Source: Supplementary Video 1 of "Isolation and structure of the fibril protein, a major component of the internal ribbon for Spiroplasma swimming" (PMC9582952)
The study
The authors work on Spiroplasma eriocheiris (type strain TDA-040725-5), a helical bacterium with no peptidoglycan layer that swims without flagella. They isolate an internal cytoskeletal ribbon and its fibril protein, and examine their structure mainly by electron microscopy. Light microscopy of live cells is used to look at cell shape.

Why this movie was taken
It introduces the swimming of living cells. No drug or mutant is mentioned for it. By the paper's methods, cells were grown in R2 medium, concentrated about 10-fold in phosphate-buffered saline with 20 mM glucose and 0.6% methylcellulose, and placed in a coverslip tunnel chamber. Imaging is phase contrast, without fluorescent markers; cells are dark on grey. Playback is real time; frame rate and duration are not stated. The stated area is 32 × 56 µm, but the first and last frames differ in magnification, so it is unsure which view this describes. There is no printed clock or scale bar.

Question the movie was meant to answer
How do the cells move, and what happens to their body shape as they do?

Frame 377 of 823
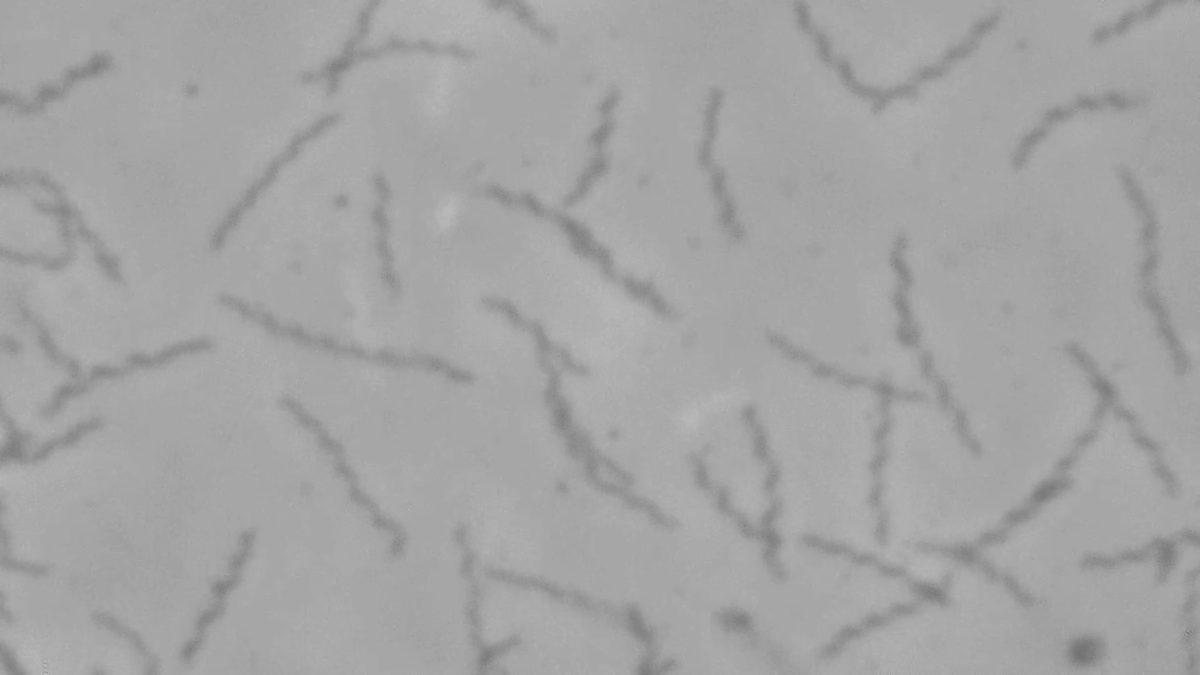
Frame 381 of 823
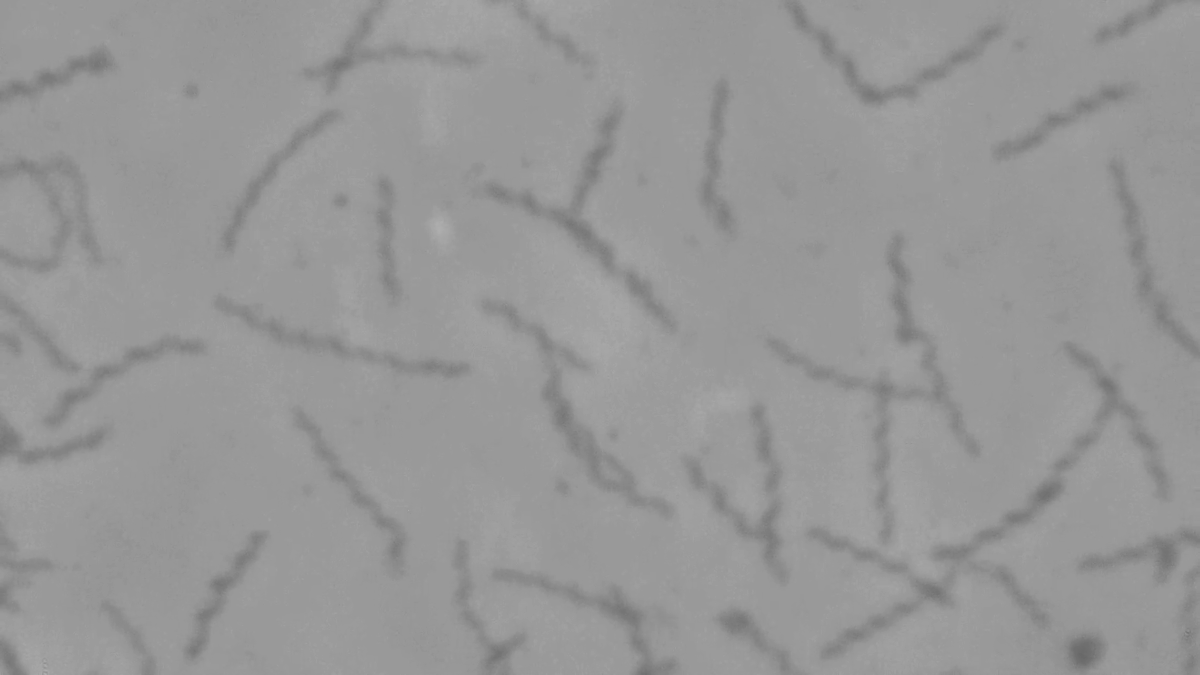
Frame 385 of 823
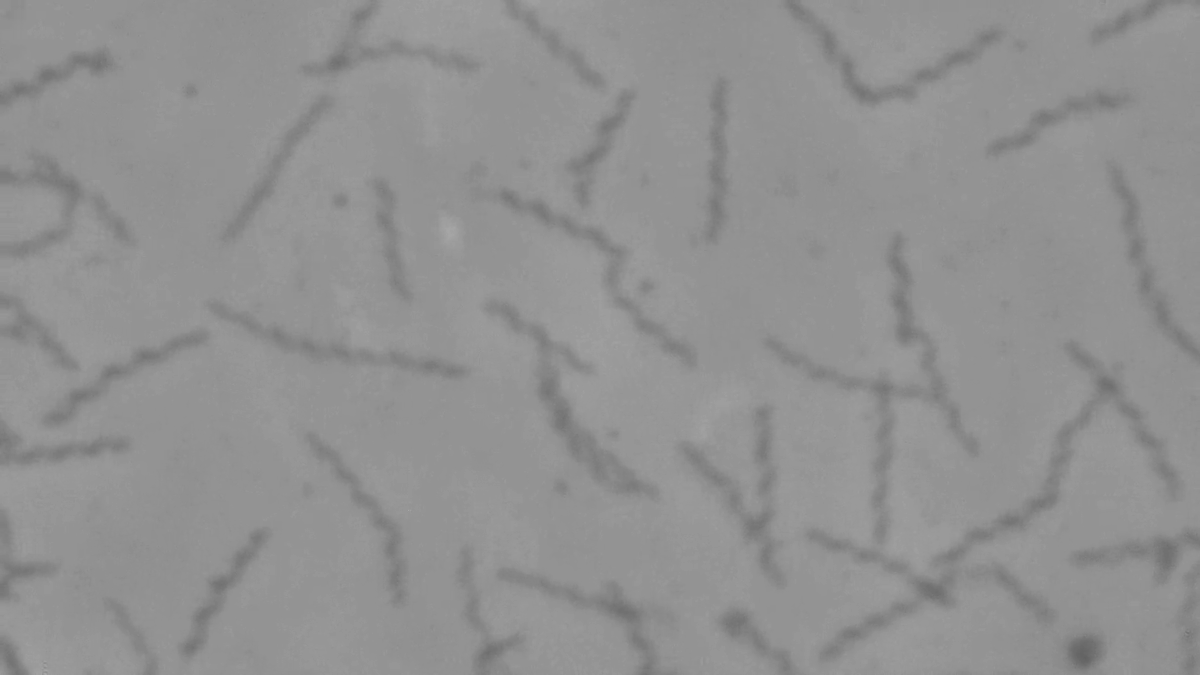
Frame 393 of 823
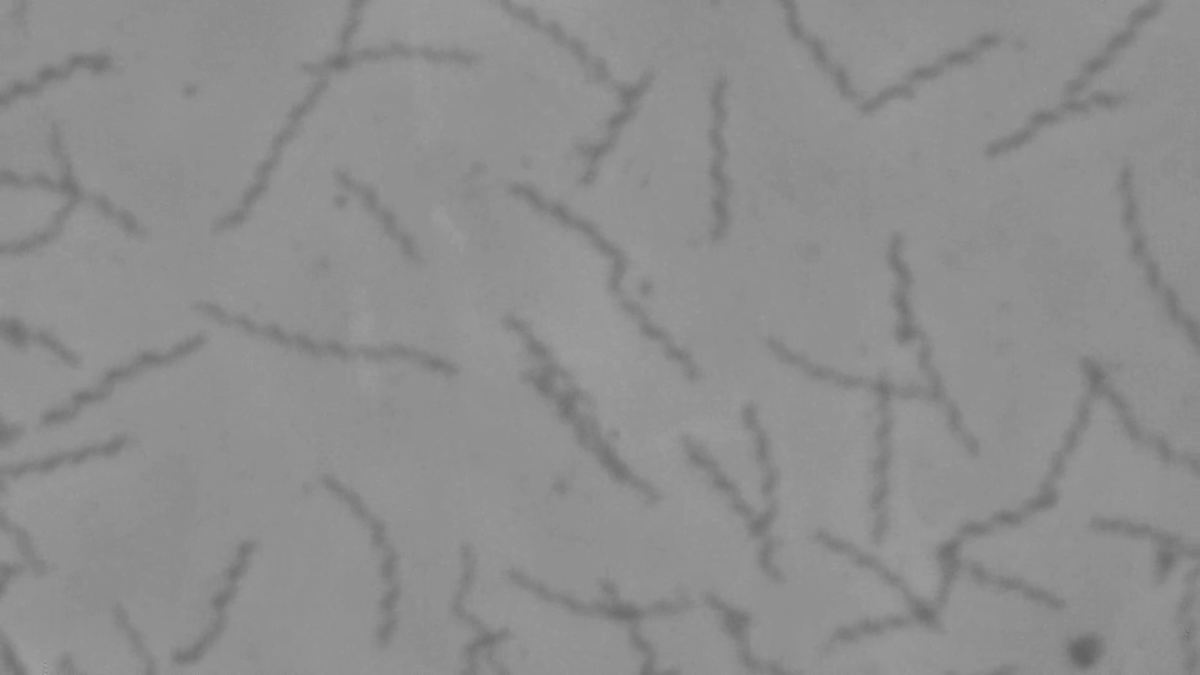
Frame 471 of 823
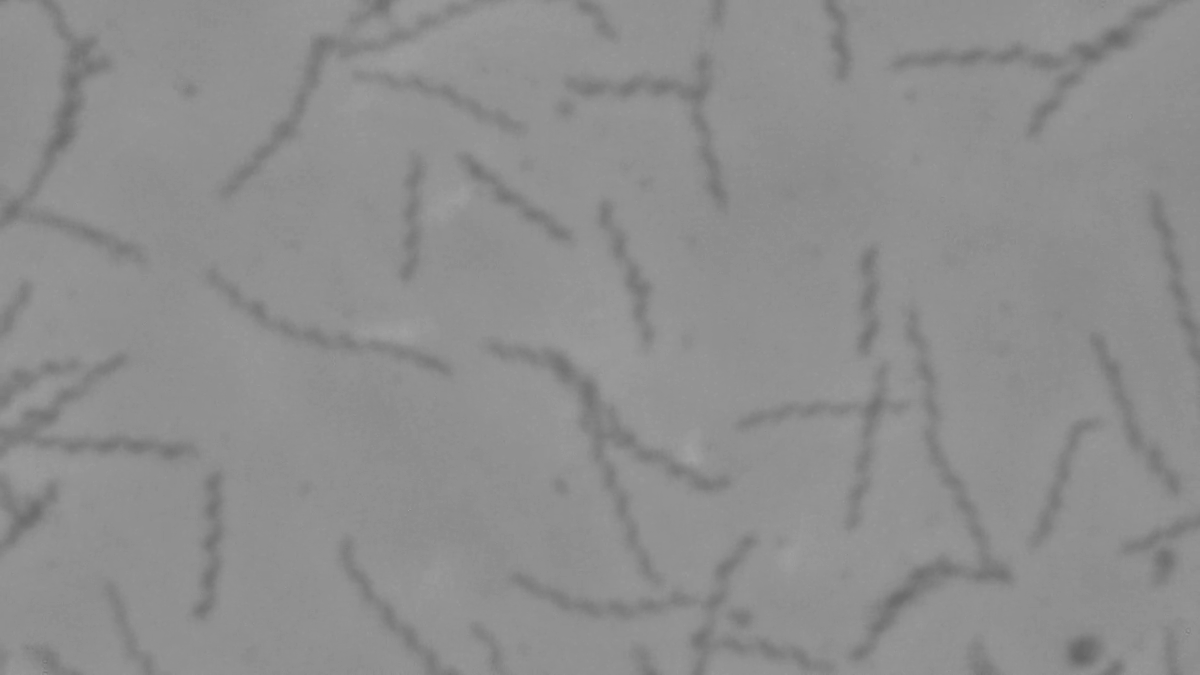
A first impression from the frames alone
Single kinks with long rests: the helix seems to rest stably in either slant. Each clear stroke shows one bend crossing the body in a few frames. All turns then slant the opposite way and stay so during a rest (about 25 frames in the lower-left cell, about 30 beside the central junction). Descriptions of Spiroplasma swimming often stress paired kinks that soon restore the original hand. Here a second kink is missing or comes much later, from the other end. This suggests two nearly equally stable whole-cell states (inference). Slant is read at one focus, so absolute hand is unknown.

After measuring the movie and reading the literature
Swimming corkscrew bacteria rest in both hands
Between strokes these corkscrew-shaped bacteria sit still with their coils slanting one way or the other, spending about two and a half times as long in one slant overall, and such two-handed resting was already described in a related species.

Spiroplasma swims by passing a bend, the kink, along its helical body; behind the kink the helix has the opposite hand. The first reader saw that after one kink the whole cell keeps the new slant through a long rest, and proposed two nearly equally stable states.

What could not be tested comes first. The movie does not give absolute hand. In simulated helices, roll leaves the slant unchanged, but focusing on the other side of the cell reverses it. Equating slant with hand is therefore an inference, supported by the travelling boundary at the kink and by the authors' own reading of Fig. 1A.

The long rests are real. I straightened isolated cells in the magnified part and measured signed slant. Values form two groups; empty background gives zero. Sixteen of 22 longer tracks flip, and 9 of 22 hold each slant for at least 20 frames. One candidate cell beside the junction also flips at 569-573 and stays flipped to 609. No quick second flip is hidden at two-frame sampling (0 of 913).

Two parts of the claim weaken. The states are not equal: occupancy is 67% against 27%, and exit rates differ about twofold. And the return kink is neither missing nor always from the other end. In the lower-left cell it came from the opposite end at 453-455 but from the same end at 743-745; the upper-middle cell also used the same end. I could not tally direction for all events.

The source paper shows one kink and both pitches in Figure 1, and no dwell times in the text, Figure 2 or supplement. The phenomenon is already in print: Boudet and colleagues showed left and right plateaus with a period near 1 s, little motion in plateaus, and some reversed kinks in S. citri. A review draws the same for Nakane 2020, which I could not read.

One lead remains. Exits are rare just after a flip and commoner later: in the minority slant 2 in 408 frames at risk, then 11 in 156; in the majority 0 in 340, then 2 in 356. The pattern survives other thresholds. It suggests timed rests, but episodes are few, and 7 of 20 track ends have weak slant, so losing cells near kinks may bias it. Mechanism is untested.

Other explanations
Whole-field focus change: 1%. Against: both slants coexist in 85% of 226 frames.
Single cells crossing the focal plane: about 4%. For: reverses slant in simulation. Against: sharp travelling boundary and bend in the plane of view, similar flips in 16 of 22 tracks, few intermediate values. Can affect individual events.
Body roll: under 1%. Simulated roll leaves the slant unchanged (0.83-0.86 at all six phases).
Second kink missed within a stroke: 1%. Against: slant is opposite afterwards and persists; 0 of 913 brief reversals.
Two nearly equal states with random hopping: about 4%. Against: twofold exit difference and rising hazard.
Slow kink pairs: compatible, a wording of the same thing. The minority rest would be the pair interval, about 1 s here against 0.26 s quoted from earlier work.

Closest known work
Nearest opened: PMC6244147 (S. citri, 1% methylcellulose): orientation plateaus marked L and R, period about 1 s, nearly no motion in plateaus, each kink switches hand, some kinks from the opposite end, variable t_pair and t_k. Same phenomenon. Different here: S. eriocheiris, a slant measurement over 22 tracks, unequal occupancy, hazard by time since flip. It cites earlier work with a 0.26 s pair interval and a roughly exponential wait between pairs.
PMC8432965 (opened): review; its Fig. 1C caption marks times the body is kept LH and RH, after Nakane 2020, and kink reversal.
PMC5289999 (opened): S. eriocheiris polarity and swimming reversal; calls right-handed the original form, unlike the source paper.
PMC13310574 (opened): cites differing right-to-left and left-to-right switching rates, so the inequality is also known.
PMC13310577, PMC9663586, PMC9710875 (opened by keyword): reconstituted cells; no dwell statistics in the passages returned.
PMC7099143 (Nakane 2020): not in the open collection, unread; probably the closest dwell data.

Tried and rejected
Whole-field focus or contrast artefact: rejected. Brightness steps at 321-391 come from the lens change and exposure; the upper-middle event at 375-383 overlaps them, but flips long after do not. Roll: rejected by simulation. Full tally of same-end versus opposite-end kinks: abandoned, because many kinks span 1-3 sampled frames and the direction fit is poor for several. Second kink always from the other end: rejected. Pitch difference between slants: none found, 35 px both, but the estimate is coarse.

